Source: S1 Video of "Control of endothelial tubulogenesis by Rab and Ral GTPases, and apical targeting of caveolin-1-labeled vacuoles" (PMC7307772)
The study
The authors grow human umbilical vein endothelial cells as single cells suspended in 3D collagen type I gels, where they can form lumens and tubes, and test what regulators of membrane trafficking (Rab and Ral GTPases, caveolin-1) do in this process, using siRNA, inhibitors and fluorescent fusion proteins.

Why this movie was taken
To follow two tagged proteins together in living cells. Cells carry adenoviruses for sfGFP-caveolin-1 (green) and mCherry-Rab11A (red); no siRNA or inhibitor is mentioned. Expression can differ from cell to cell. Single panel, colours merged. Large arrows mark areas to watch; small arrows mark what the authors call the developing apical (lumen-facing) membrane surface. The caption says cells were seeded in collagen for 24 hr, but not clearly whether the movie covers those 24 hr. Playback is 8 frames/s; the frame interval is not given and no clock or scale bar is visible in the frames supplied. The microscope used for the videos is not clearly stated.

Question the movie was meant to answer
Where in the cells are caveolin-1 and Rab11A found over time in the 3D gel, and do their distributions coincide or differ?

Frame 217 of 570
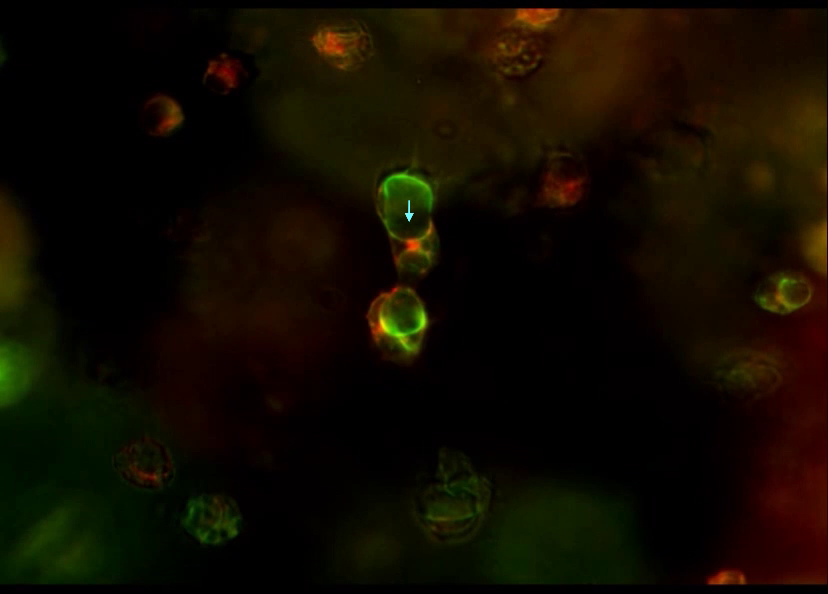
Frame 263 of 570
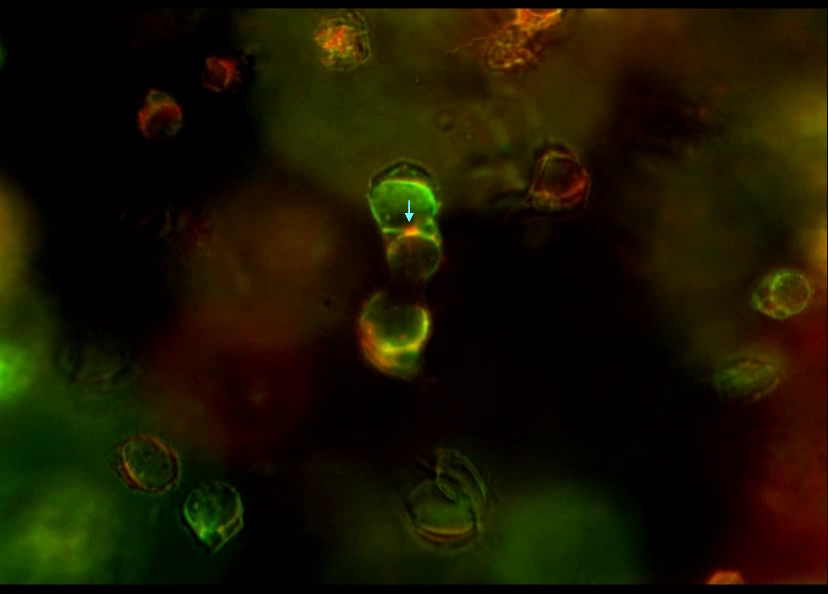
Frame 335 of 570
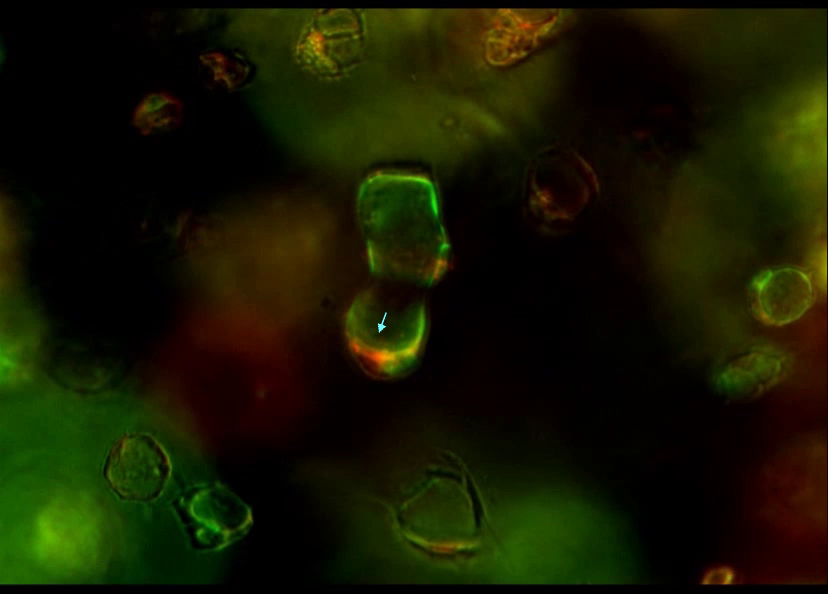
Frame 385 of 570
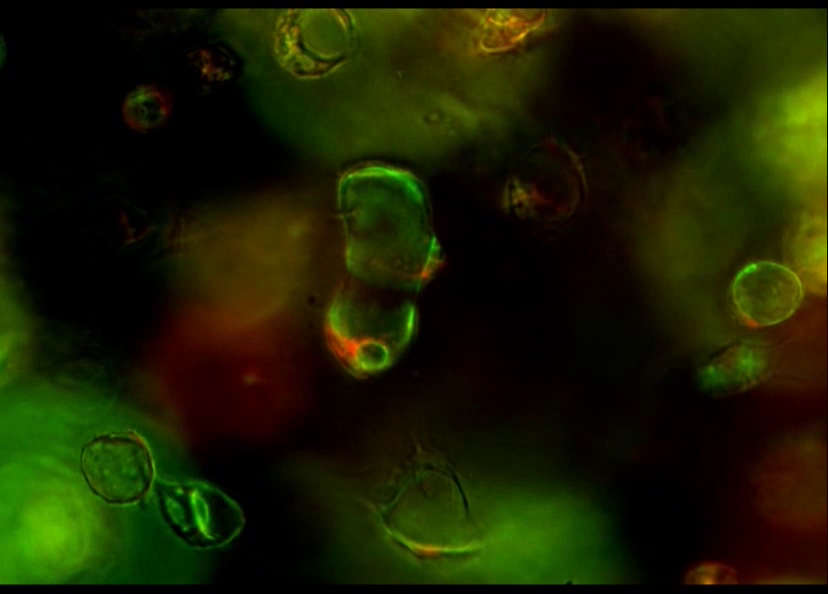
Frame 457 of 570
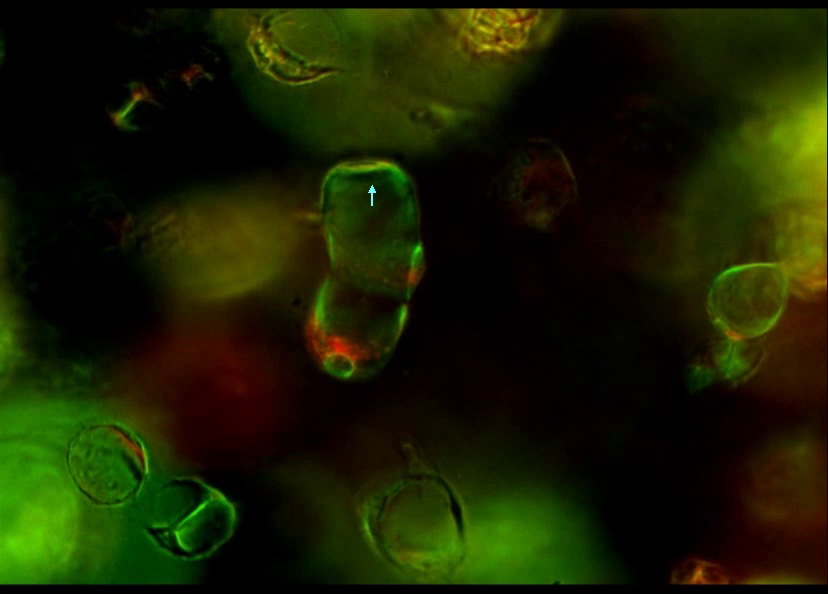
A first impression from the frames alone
A long-lived partition between two cells' spaces is lost abruptly and the Rab11A focus there disperses. Seen: the two spaces press against each other across one bowed, marker-bearing partition. At frame 293 it is still a clear line; per the frame-by-frame notes it breaks at 293-294. From 309 on, the outer walls run as one wider tube, with Rab11A mainly at one sidewall. Known: endothelial cells can connect vacuoles and lumens across contacts. Inference: an abrupt loss after long contact suggests local membrane fusion or rupture followed by retraction, not slow thinning. Rab11A endosomes may have been held by the partition or just carried away with its cytoplasm. Other outlines stay sharp, so a field-wide focus shift is unlikely, but tilting of the partition is possible.

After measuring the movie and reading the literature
Wall between two cells' fluid spaces suddenly disappears
As blood-vessel cells hollow out side by side in a collagen gel, the wall between two neighbouring fluid spaces first thins and is pushed along, then disappears from view within about one time step, leaving what looks like one shared tube, although a real opening was not tested.

What cannot be settled comes first: no z-stack and no dye exist, so whether the two spaces really join is inferred, and the cause is untested.

Endothelial cells suspended in collagen hollow out individually and then must connect their spaces. In S1 the upper and middle arrowed cells seem to do this in view. They begin as separate spheres of different colour balance. By frame 212 their spaces face each other across two membranes with a Rab11A-rich wedge between. Over frames 212-276 the wedge narrows (red width 17-18 to 11 rows) and the membranes press into one bright line. In frames 280-290 the line slides about 13 pixels into the middle cell. Then it goes: green height 102, 79, 40, 28 in frames 292 to 295.

The movie has a rhythm of about four frames, so the loss takes about one acquired interval. Remote boxes do not change at 293-294. A broad, fading band of puncta and a bright sidewall spot remain. The first reader was right that the line is lost abruptly, but thinning and displacement come first. Sidewall red climbs before the loss (24 to 47, frames 244 to 293) and then holds near 50 while the middle falls. Cytoplasm moved aside explains this without tethering; this is one event.

Could the wall have tilted? Some evidence favours it: the residual band, sharpness drift at the upper wall after frame 300, and no valid focus control in the lower cell, where an annotation arrow sits. Other movies make it less likely. In S4 a red cell and a green cell share a wall that vanishes at 325-326; red edges separate along the outer wall and colour territories stay distinct, although a position or focus step falls at the same time. In S2 a wall shortens as a stump. In S3 loss is slow; in S5 the wall persists. So the septum is lost in 4 of 5 pairs followed, abruptly in 2 of 5.

The paper discusses vacuole fusion within individual cells and shows fixed lumens; the passages and Figs 9, 10 and 12 do not describe the wall opening. Yet the authors' arrow points at this wall and disappears exactly at the loss. Lumens fusing by breaking the contact between them is known in epithelial cysts, and fusion of apical compartments in zebrafish vessels. I judge this a real loss of a visible wall, most likely an opening, and a new case of a known kind.

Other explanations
1) Wall tilts or leaves the focal plane but stays intact (about 18%): for, stepwise sliding, broad residual band, local sharpness drift, step in S4 at the same time as loss; against, steady remote boxes, no line returning in the remaining ~275 frames of S1, stump in S2 and edge separation in S4. 2) Vacuole-vacuole fusion inside one cell (about 5%): for, the paper's subject; against, separate spheres of different colour in the early frames (a check and supplied sheets), and colour differs across the S4 wall. 3) Whole-cell fusion (under 5%): territories stay distinct in S4; not tested in S1, where both cells carry both markers. 4) Splice, display or bleaching artefact (under 3%): only the local box changes strongly; frame blending affects apparent speed, not the loss. 5) Junction peeling versus membrane fusion versus rupture: not separable; all lie inside the main explanation.

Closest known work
Nearest opened: PMC12238380 (passages): neighbouring lumens in MDCK cysts fuse by breaking the junctions between them, pressure favouring it. Same: two fluid spaces press together and the contact is lost. Different: epithelial cysts, over many hours, no Rab11A in the passages read. PMC4401649 (passages): in zebrafish vessels apical membranes of two luminal compartments touch, fuse, break and rejoin quickly, within a cell, with flow. PMC3899873 (passages): a model paper citing Kamei et al. for vacuole fusion and serial transfer of quantum dots between compartments of zebrafish vessels; Kamei not opened. PMC5598984 (passages): same lab, vacuole fusion and multicellular lumens in collagen; no wall opening between cells in passages read. PMC8380458 (search excerpt only): Rasip1 in anastomosis and lumen formation. Left as new: the live sequence thin, slide, vanish in single HUVEC-type cells in collagen, and Rab11A moving to a sidewall beforehand (1 event).

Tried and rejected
Full-frame load failed on memory, redone by region. 'Not slow thinning' rejected: narrowing measured first. 'Rab11A disperses because of the break' weakened: sidewall rise starts earlier. Frame-level speed rejected as a rate. Field-wide focus jump at 293-294 rejected by remote boxes, but the lower-cell sharpness control was withdrawn because an arrow lies in it. S1 middle/lower wall (frames 230-242): too dim to call, not counted. S1 lower-left pair (frames 504-545): outlines become a dumbbell, no marked wall to time, not counted. Six literature searches returned no title or excerpt on Rab11A at such a wall; weak evidence.

